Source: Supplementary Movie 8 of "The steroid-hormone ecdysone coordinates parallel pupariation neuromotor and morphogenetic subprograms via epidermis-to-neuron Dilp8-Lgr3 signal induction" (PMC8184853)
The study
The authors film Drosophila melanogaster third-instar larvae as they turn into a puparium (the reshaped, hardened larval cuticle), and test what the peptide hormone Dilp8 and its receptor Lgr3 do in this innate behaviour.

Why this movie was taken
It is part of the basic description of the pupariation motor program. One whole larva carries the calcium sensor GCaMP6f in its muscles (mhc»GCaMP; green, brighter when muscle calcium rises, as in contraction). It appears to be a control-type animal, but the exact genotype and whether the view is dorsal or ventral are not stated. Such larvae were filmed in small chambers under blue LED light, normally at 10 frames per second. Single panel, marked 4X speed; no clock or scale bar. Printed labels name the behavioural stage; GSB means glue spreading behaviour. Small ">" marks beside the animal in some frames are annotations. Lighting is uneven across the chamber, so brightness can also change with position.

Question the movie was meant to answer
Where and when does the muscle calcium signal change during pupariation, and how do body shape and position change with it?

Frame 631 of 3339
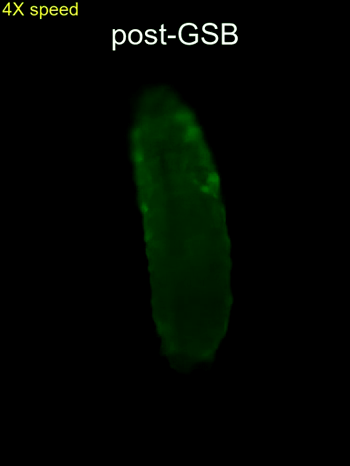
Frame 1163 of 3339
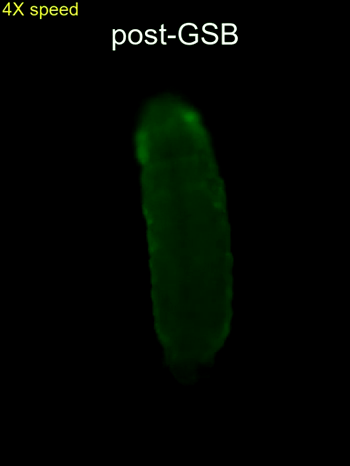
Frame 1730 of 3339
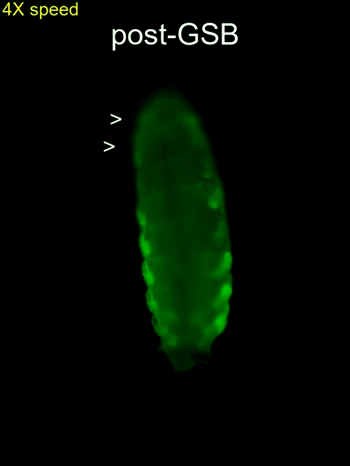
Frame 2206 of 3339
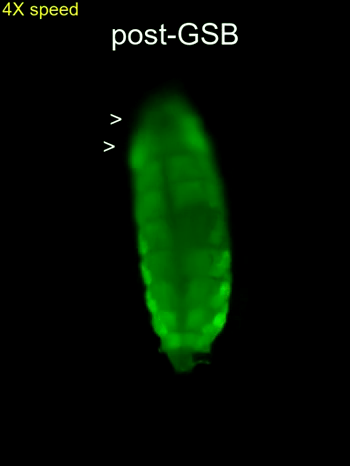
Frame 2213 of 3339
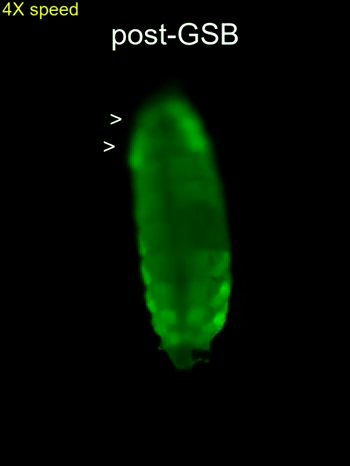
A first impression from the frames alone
Front muscles switch off partway through long contractions while the rest stays active. Seen: in long bursts near 913, 1081, 1330 and 1730 the front joins at onset and then goes dark, while the segmental blocks behind stay bright and scalloped (frames 1333, 1714, 1730). In an ordinary burst such as 1429 the front patches are among the brightest muscles. Inference: motor output to the front is ended separately from the rest, so rear pressure acts on a relaxed front. This could inflate or shape the front, for example the future operculum region. Blurring of the front means defocus may contribute.

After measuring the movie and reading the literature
Rear muscles outlast the front in long squeezes
As a fly larva moulds its pupal case, its front muscles dim early in the longest body squeezes while the rear stays active, seen in five of five long squeezes in one animal and in the only one in a second animal, and the front does not last longer when the rear does.

First the limits. No calcium-insensitive marker, refocused film, motor recording or mutant post-GSB movie was available, and only two animals show this stage. Cause and function are therefore untested, and no calls remain for the supplementary figures I did not open.

After spreading its glue, a fly larva keeps squeezing its body while the cuticle hardens. The first reader saw the front go dark during the longest squeezes while the rear stays bright. This is present in 4 of 4 named bursts: for example front/middle dF/F0 is 0.35/2.09 at frame 925, 0.11/1.29 at 1093, 0.07/1.07 at 1357 and 0.00/1.36 at 1729 (images; kymograph).

The first reader's contrast with ordinary bursts needs correcting. In 22 bursts before frame 1780 the front fell to half before the middle in 20. In the 5 long bursts the front took 8-16 frames, within the ordinary range of 5-20, while the middle took 25-53. Long squeezes are thus long because the rear carries on, not because the front is cut short. Front duration is not constant, but it did not grow with rear duration in this animal (Spearman 0.11, p=0.62).

Movie 7 gives one long burst, again with early front fall (20 frames against 90) and a step near one segment border, which argues against focus and lighting. But it also holds evidence against a clean separation: front and middle offsets lean together (0.43, p=0.076), the front band returns to 1.75 at frame 2843, and the late front is below the middle in only 10 of 17 ordinary bursts. In main too, the front partly follows the second rear surges. Later the balance shifts: the late front exceeds the middle in 7 of 10 main and 8 of 9 Movie 7 bursts.

No swelling of the front beyond 1-2 pixels was measured, so rear pressure shaping a relaxed front is not supported.

The paper marks one or two long contractions as the post-GSB1/2 boundary using whole-body traces, links operculum formation to tetanic front muscles, and describes a calcium-negative front squeezed from behind in pre-GSB. Pupal ecdysis has compartmental movements (PMC8331185). What remains new is the regional timing in post-GSB, a new case of a known kind.

Inference only: the last long contraction may mark a change from rear-prolonged to front-prolonged squeezing, near the authors' '>' marks. The simplest next test is front and rear traces from the authors' 13 plus 13 control recordings, aligned to the boundary contraction.

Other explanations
1) Defocus or the front leaving the focal plane: about 0.07. For: the main front is blurred and no constant marker exists; light could leak beyond the fixed band. Against: front sum reaches baseline (f1729 0.00), the similarly blurred front is bright in ordinary bursts, and Movie 7 is sharper with a step near a segment border.

2) Camera exposure ('-ex snow'): about 0.03. A linear gain change cannot alter the ratio, and the rear rises as the front falls (f913).

3) Lighting, bleaching, saturation: about 0.02. The front recovers soon afterwards and the near-saturated pixel fraction stays 0.003-0.004.

4) Special early shut-off of the front in long bursts (first reader): about 0.15. Against: 5 of 5 main half-falls lie within the ordinary range 5-20, and Movie 7 is 20 against an ordinary median of 20. For: weak front onset at 1705.

5) Long bursts as two fused bursts, the second poor in front: about 0.35, compatible with the main reading. For: double rear peaks at 1321/1345, 1711/1747, and 2808/2843 in Movie 7. Against: 901 and 1069 have one peak, and the front partly returns in all three double bursts.

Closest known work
Nearest opened: PMC8184853 (source). Same: the movie, the prolonged boundary contraction, front muscle tetanus at operculum formation, and a GCaMP-negative front under rear pressure in pre-GSB. New here: regional timing in post-GSB, namely that in 5 of 5 plus 1 of 1 long bursts the front half-falls within its ordinary time while the rear goes on.

PMC8331185 (opened at passages): pupal ecdysis about 12 h later has posterior-only and anterior-only movements. Same kind of compartmental output, later stage; it leaves early prepupal pattern undetermined.

Not opened, abstracts only: PMC5226733 (cuticle protein and puparium shape) and PMC4637366 (fictive larval locomotor patterns).

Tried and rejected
Front inflation: width at three front rows (main) and four (Movie 7) changed by 1-2 pixels and stayed in the ordinary range; dorsoventral change untested. Special early front cut-off: not supported by half-fall times. A strictly fixed front duration: withdrawn, it varies 5-20 and 14-25 frames. Complete skipping of second surges by the front: withdrawn, it partly returns in 3 of 3. A front rebound as a regular sequel: withdrawn, f1387 is also the front-led onset of the next burst and f1681 is front-led before the long burst. First '>' detector missed the marks because of its search window; differencing found them at 1705-1711. Literature searches found no post-GSB regional description.

